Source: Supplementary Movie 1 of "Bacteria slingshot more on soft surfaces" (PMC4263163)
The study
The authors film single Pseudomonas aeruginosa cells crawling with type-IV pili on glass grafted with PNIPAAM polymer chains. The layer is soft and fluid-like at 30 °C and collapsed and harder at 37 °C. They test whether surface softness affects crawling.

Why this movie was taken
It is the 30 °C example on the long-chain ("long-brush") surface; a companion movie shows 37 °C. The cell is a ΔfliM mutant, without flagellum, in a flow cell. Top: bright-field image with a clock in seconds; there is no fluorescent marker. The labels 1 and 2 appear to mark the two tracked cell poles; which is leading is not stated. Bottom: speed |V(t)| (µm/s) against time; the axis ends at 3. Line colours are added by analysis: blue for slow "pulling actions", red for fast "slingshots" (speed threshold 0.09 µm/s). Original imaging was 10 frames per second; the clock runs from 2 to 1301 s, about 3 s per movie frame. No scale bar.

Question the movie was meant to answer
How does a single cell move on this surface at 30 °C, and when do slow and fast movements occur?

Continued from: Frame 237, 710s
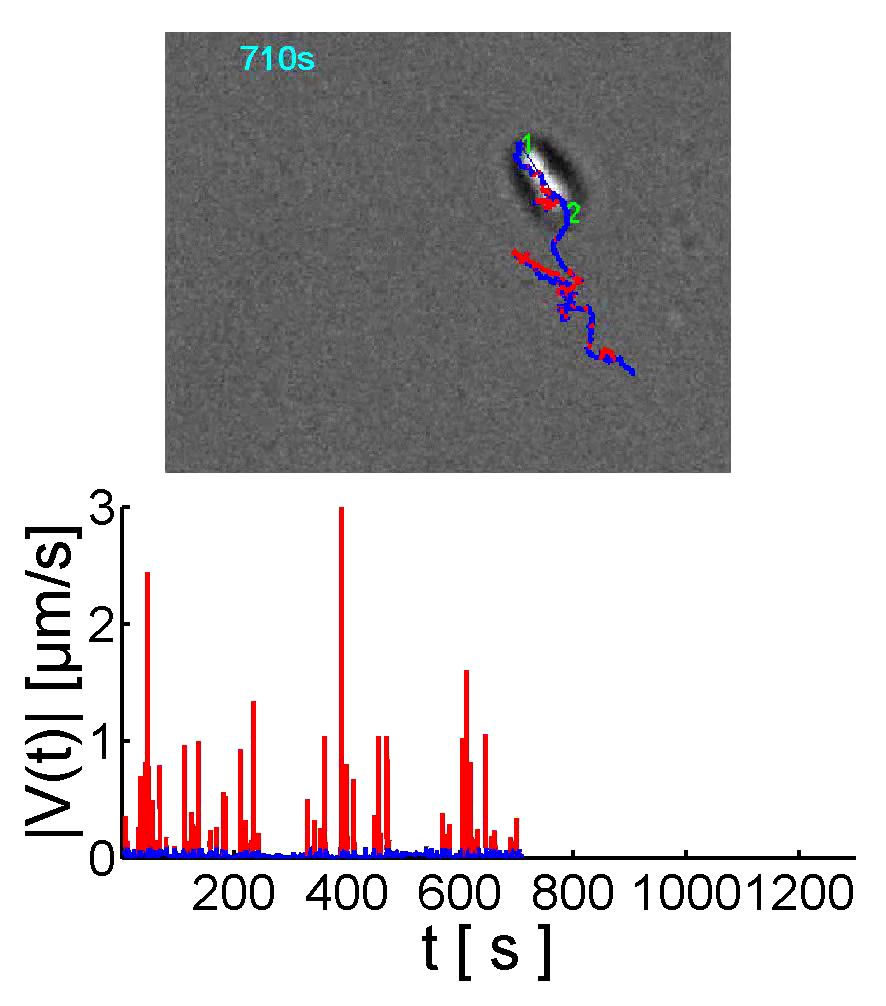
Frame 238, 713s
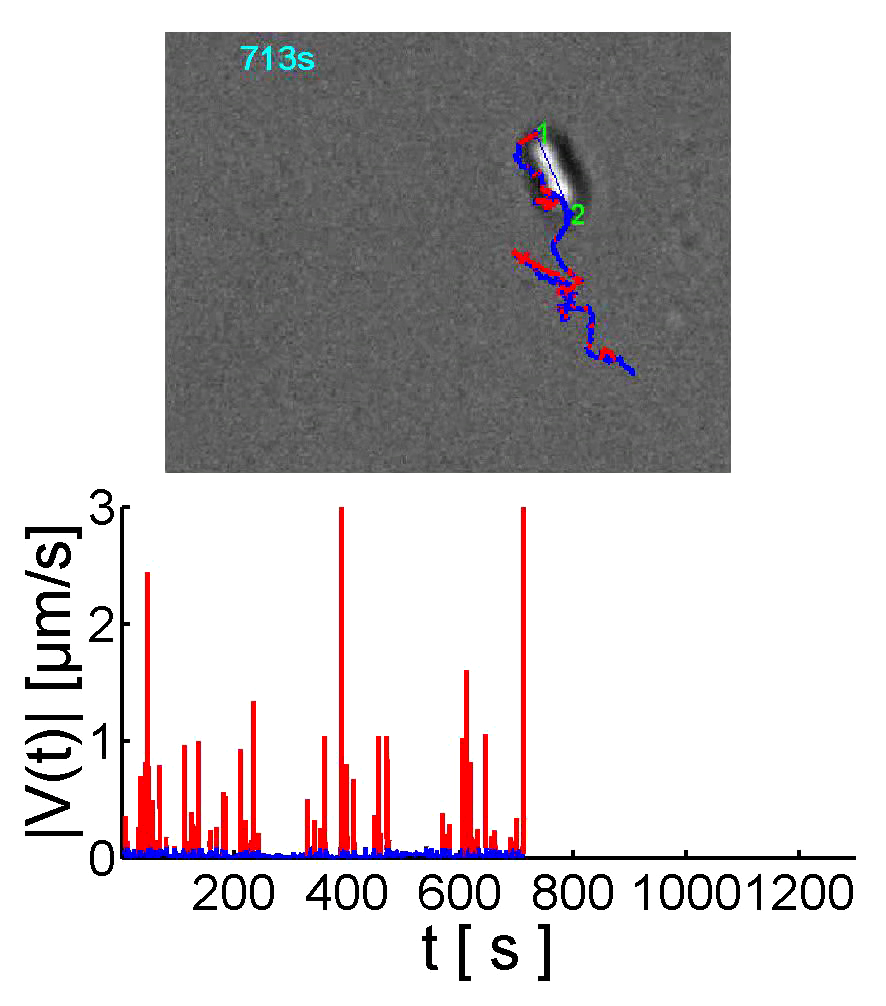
The cell makes another very fast slingshot, but this time the leading pole swings while the rear stays put. Pole 1 jumps sideways and slightly forward by about a quarter of a pole-to-pole length, pole 2 barely shifts, and the axis turns about 10°, so the angle reached at 710 s did not last. Speed again hits the top of the plot, at least 3 µm/s, after seconds of only slow motion, too fast for known pilus retraction alone.

Pili holding pole 1 on one side probably let go, and still-tensed pili on the other side recoiled. Pole 2 served as the pivot, perhaps through its own pili or through body adhesion. With pole 1 as pivot at 361 s and no firm pivot at 392 s, the outcome of a snap seems to depend on which attachments remain. The body also looks narrower and sharper, so it may have settled flatter, though a focus change could mimic this.

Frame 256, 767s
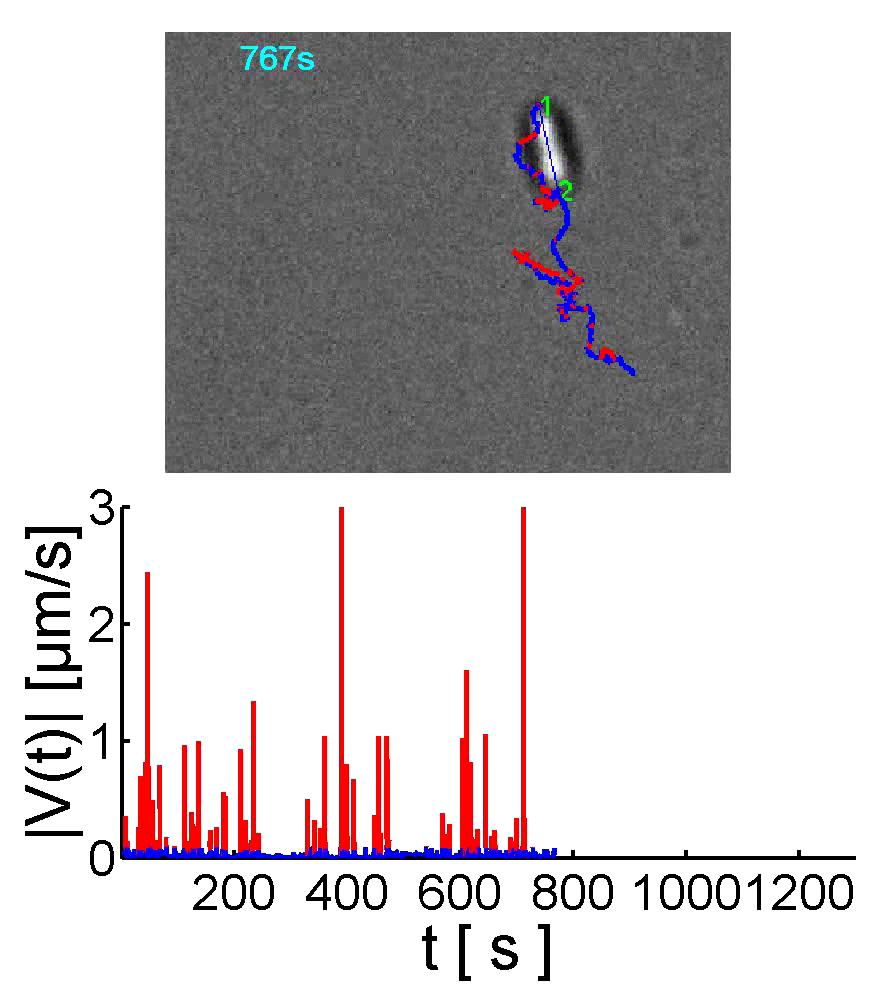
The cell converts the big 713 s sideways snap into smooth forward travel. One small aftershock, about 0.3 µm/s, follows near 715 s and barely moves the body. Both poles then advance almost in parallel, gaining roughly a quarter of a pole-to-pole length by about 740 s by slow pulling alone. Pili still attached at pole 1 are probably reeling in, and the snap may have freed an attachment that was holding the cell back. The equally fast snap at 392 s was followed by backward slip, so the size of a release does not predict what comes next.

After a brief pause, pole 2 swings sideways by about a tenth of a length between 749 and 758 s while pole 1 barely advances, and progress then almost stops. The axis ends about 10° from its 713 s angle, turned further in the sense of that snap and closer to the line of travel. The rear may be falling in behind the pull as its grip loosens, or pili at pole 2 may be tugging it. The drawn track follows pole 1, so a quick movement of pole 2 alone might not register as a slingshot.

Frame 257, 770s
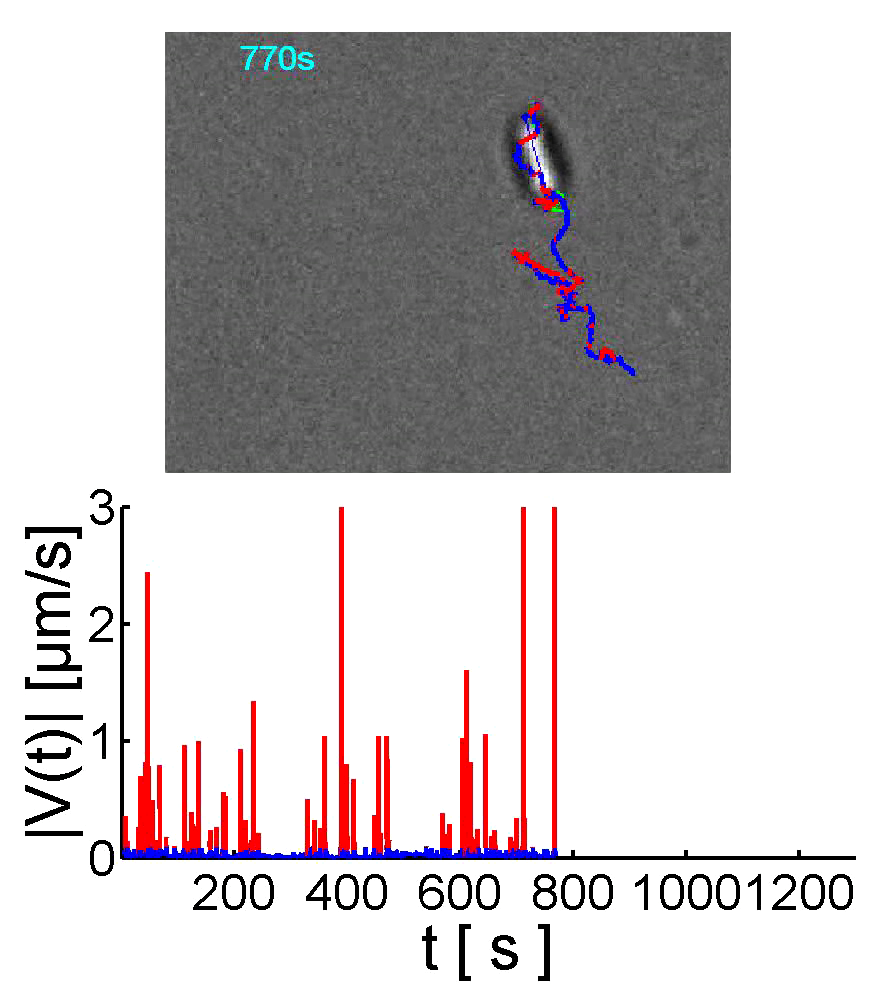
The near-stall breaks in a third very fast slingshot, which throws the whole cell sideways and backward. Both poles shift together by roughly a fifth of a pole-to-pole length, and the axis turns only a few degrees. Pole 1 loses perhaps a third to a half of the forward ground gained since 713 s and moves sideways against the sense of that snap. Speed again reaches the top of the plot, at least 3 µm/s, after more than 50 s of slow motion alone.

A loaded pilus holding pole 1 forward probably let go, and connections pulling the other way, at pole 1 or pole 2, recoiled. As at 392 s, the near-parallel slide suggests that no pole was firmly pinned, so pole 2, the pivot at 713 s, had probably lost its grip. The pause before it fits pili locked in opposition, though tension could have built only at the end. Smooth travel after a snap evidently does not mean the cell has shed its opposing attachments for long.

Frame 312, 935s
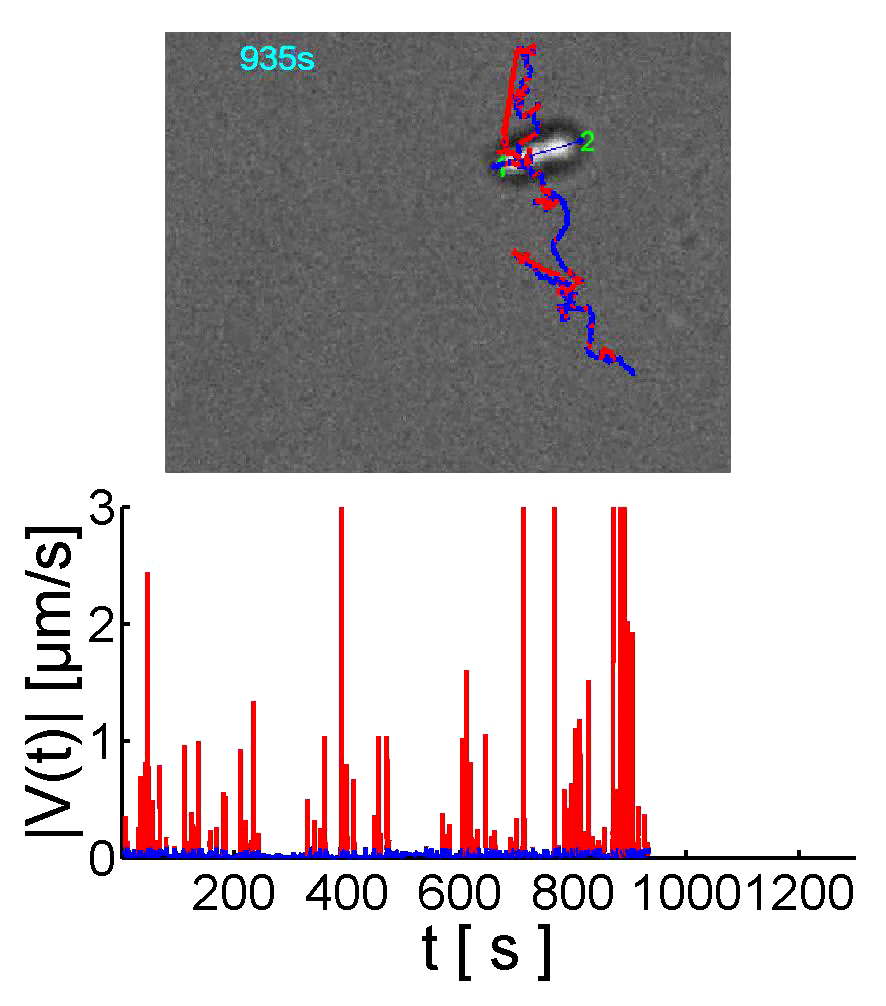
The cell first crawls forward, then undergoes its largest reorientation so far and sets off on a new heading. After little gain by 797 s, pole 1 advances about two-thirds of a pole-to-pole length by 854 s amid slingshots of up to about 1.5 µm/s, so pulling and release together produced progress. The cell then holds still until a snap of at least 3 µm/s near 871 s throws both poles back and sideways by about a fifth of a length.

From about 885 s snaps hit the top of the plot again. By 887 s pole 1 has shifted sideways by about a fifth of a length, and by 890 s, a single three-second step later, it sweeps back by about 1.2 lengths. Pole 2 moves by little more than a third, and the axis turns roughly 70°, if the pole labels stayed correct through the jump. Weaker snaps, near 2 µm/s, carry the turn to about 90° by 908 s. Forward pili at pole 1 probably let go, while adhesion or pili at pole 2 made a loose pivot. The speed and the preceding snap favour recoiling attachments, though flow could also turn a cell held by its rear.

By 935 s both poles have moved along the new axis by about a third of a length, pole 1 leading, with only small snaps. New attachments there probably set this course.

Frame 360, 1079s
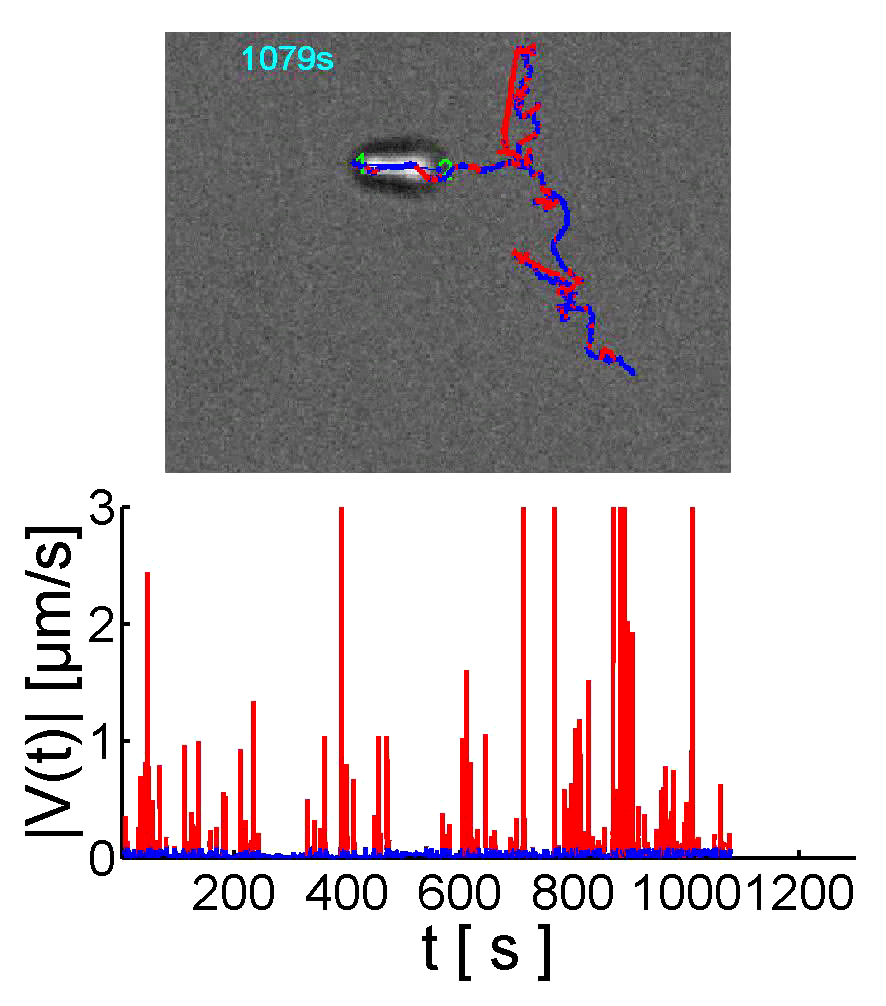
The cell holds its new heading and makes its straightest long run so far, gaining about one and three-quarter pole-to-pole lengths with pole 1 leading. This supports the idea that fresh attachments at pole 1 set the course after the large turn. The advance is stop-and-go: little gain by 959 s while pole 2 swings in line behind, a fast stretch by 983 s with snaps up to about 0.8 µm/s, then slow going until 1007 s, with the body turned off the line of travel. Steady flow alone would not explain that rhythm, so working pili remain the likelier engine.

Near 1010 s two slingshots come within a few seconds. The first, about 0.9 µm/s, shifts the poles sideways in opposite directions and turns the axis by about 10° toward the line of travel. The second, at least 3 µm/s near 1012 s, throws the whole cell obliquely forward, both poles moving about a quarter of a length with little further turning. One release probably freed the rear to swing, and the next removed a rearward or sideways-pulling attachment so that tensed forward pili could recoil. Even the fastest snaps can therefore help progress. Slow pulling then carries both poles onward, and later snaps are weaker, near 0.6 µm/s or less, with only small sideways weaving.

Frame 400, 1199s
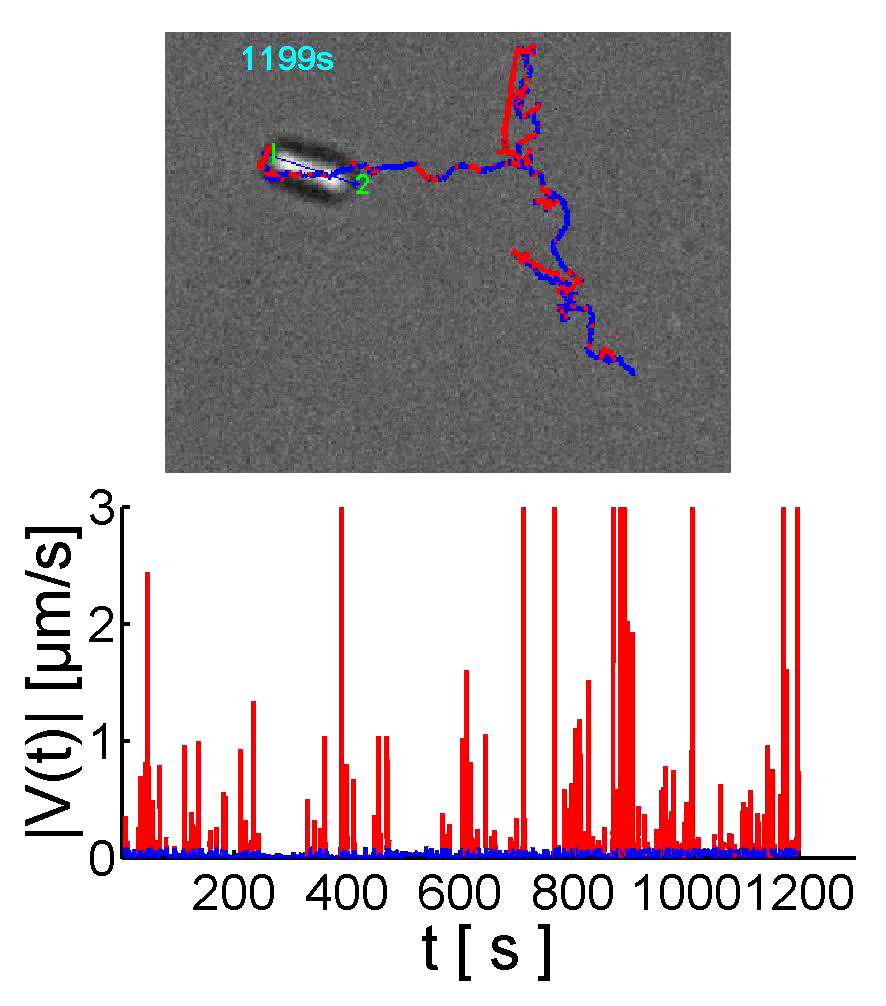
The cell keeps its heading for more than another body length, pole 1 leading, but probably tips partly off the surface on the way. By 1097 s pole 2 has closed in on pole 1, and until about 1145 s the projected body stays 15–30% shorter, wider and brighter while pole 1 keeps advancing. A real cell cannot shorten so quickly, so the rear probably lifted while pili at pole 1 held; focus could exaggerate this. The rear then swings loosely about pole 1, out by about 30° by 1148 s and back by 1160 s, with snaps up to about 0.95 µm/s, as the length returns. Pole 1 barely retreats, so its anchors seem to have held.

Near 1173 s a slingshot of at least 3 µm/s throws the cell back: pole 1 by about a fifth of a length, pole 2 by more than a third, rearward and sideways. A forward anchor probably let go against a rear connection. A second snap of about 1.6 µm/s swings pole 2 most of the way back by 1178 s. Pole 1 then regains ground, and near 1198 s another very fast snap accompanies its sideways swing, turning the axis about 10° while pole 2 moves little. Pili pulling sideways at pole 1 probably won there, with the rear as a loose pivot.

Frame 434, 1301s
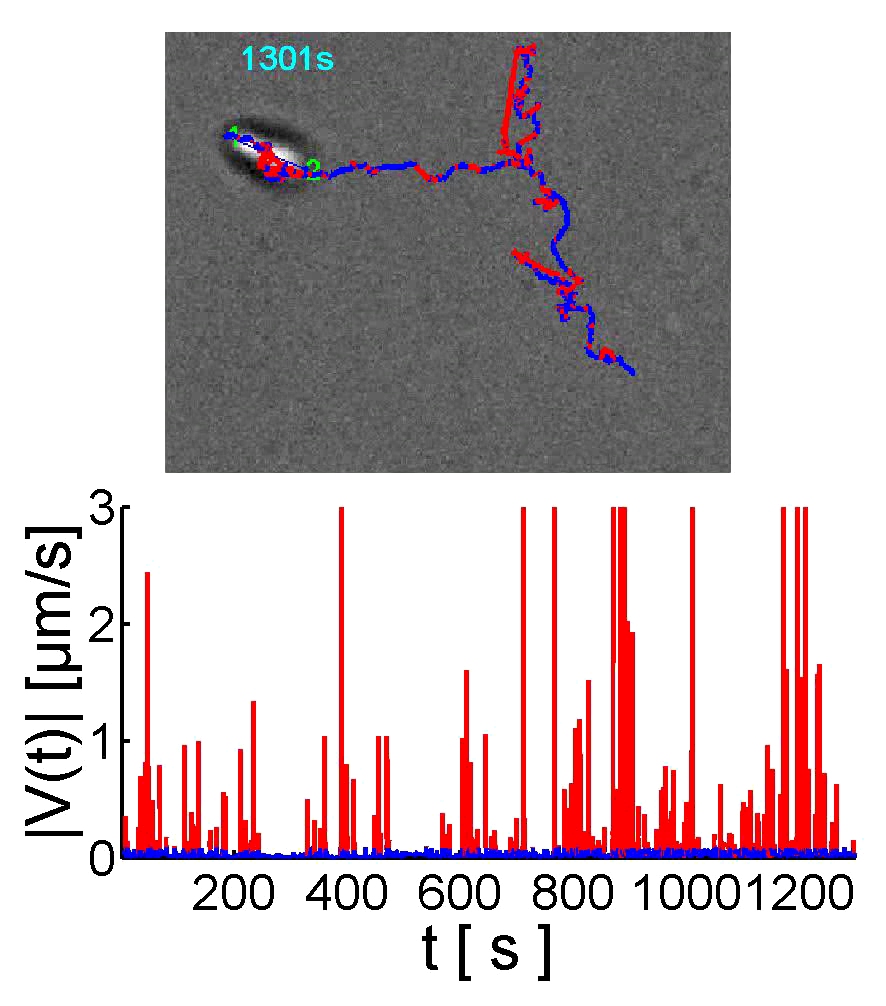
The cell is thrown back once more, appears to tip up, then resumes slow pulling. A snap of about 1.5 µm/s near 1202 s first shifts the whole body sideways by nearly a fifth of a pole-to-pole length. Near 1213 s a slingshot of at least 3 µm/s then throws both poles back together by about 0.6 of a length, with the axis turning less than 10°. A forward anchor at pole 1 probably gave way to a rear connection, leaving no firm pivot.

Pole 2 then closes in on pole 1, which itself creeps forward, until by 1232 s the projected body is round, broad and only about 60% of its usual length. By 1238 s, amid snaps near 1.6 µm/s, pole 2 drops back out to one side and the full length returns. The rear swings on to about 40° from the line of travel by 1244 s and snaps back by 1247 s at about 0.7 µm/s. This second reversible shortening, again ending in a loose swing about pole 1, strengthens the idea that the rear lifts while pole 1 stays attached.

Afterwards only one notable snap, about 0.6 µm/s near 1266 s, interrupts slow pulling. Between 1250 and 1301 s the cell gains about 0.4 of a length, pole 2 following, which suggests that pili at pole 1 have regained grip.

Over the movie, slow pulling fills most of the time, while brief snaps advance, reverse or turn the cell; the effect of softness still needs the 37 °C comparison.

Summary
This flagellum-less cell crawls with type-IV pili. In the accepted model, polar pili extend, grip and retract against one another; when one lets go, stored tension snaps the body (PMC5385500). The pili themselves are not visible here. Pole 1 leads, ending about six pole-to-pole lengths from its start. Clustered slingshots slip and reorient the cell until about 245 s, then slow pulling carries it forward. A snap at 361 s turns it, and after a stall another at 392 s throws it back over half a length. A snap near 472 s recovers much of a further slip, and the cell glides about one length by 557 s, then alternates tug-of-war with progress. Snaps of at least 3 µm/s swing pole 1 at 713 s and shift the body sideways and backward at 770 s. Between 887 and 890 s pole 1 sweeps back by more than a length; the axis turns about 70° at once and 90° by 908 s, leading into a long, stop-and-go run on a new heading. Recoils near 1173 and 1213 s interrupt it; slow pulling resumes by 1301 s.

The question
The movie answers the descriptive question clearly for this one cell, but the mechanism only partly. Slow pulling fills most of the time. Slingshots are brief and irregular, often clustered (30–70, 570–645, 790–910 s) but sometimes isolated after slow motion or near-stall (392, 713, 770 s). They turn the cell (361, 713 s), throw it back (392, 1213 s) or help it forward (472, 1012 s), so neither class has one fixed role. The 0.09 µm/s threshold defines the two classes, and the plot clips at 3 µm/s. Pilus release is inferred. In the companion 37 °C movie, also of one cell, only one snap in about 870 s reaches the plot's top and the rest stay near 0.3 µm/s or below, on a straighter track. That fits larger, more frequent snaps on the soft layer, but one cell per condition cannot establish it.

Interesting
First, very fast snaps become commoner: one reaches the plot's top before 700 s, at least eight afterwards. The cell may have gained pili, since in other work piliation rises after surface contact (PMC5385500), or met stickier polymer. Confidence is low, with one cell and possible tracking jumps. Test with labelled pili, many cells and repeated crossings of the same area.

Second, the projected body shortens reversibly at about 1097–1145 s and near 1232 s, probably because the rear lifts while pole 1 holds. Each time it also looks broader and brighter, and the rear then swings out by 30° or more and back, as a loosened end would. This could free the cell to change heading, although here it returns to its course. Confidence is moderate; focus changes could contribute. Interference reflection or three-dimensional imaging would show whether the rear leaves the surface.

Third, pole 1 keeps resuming the lead after backward recoils and the large turn, so mechanical reversal need not switch the working pole. In other work, cells place the extension motor PilB at the leading pole and the Pil-Chp system controls this polarity (PMC10519157). Confidence is moderate, provided the pole labels stayed correct. Test by imaging labelled pili and fluorescent PilB during recoils, and compare Pil-Chp mutants.

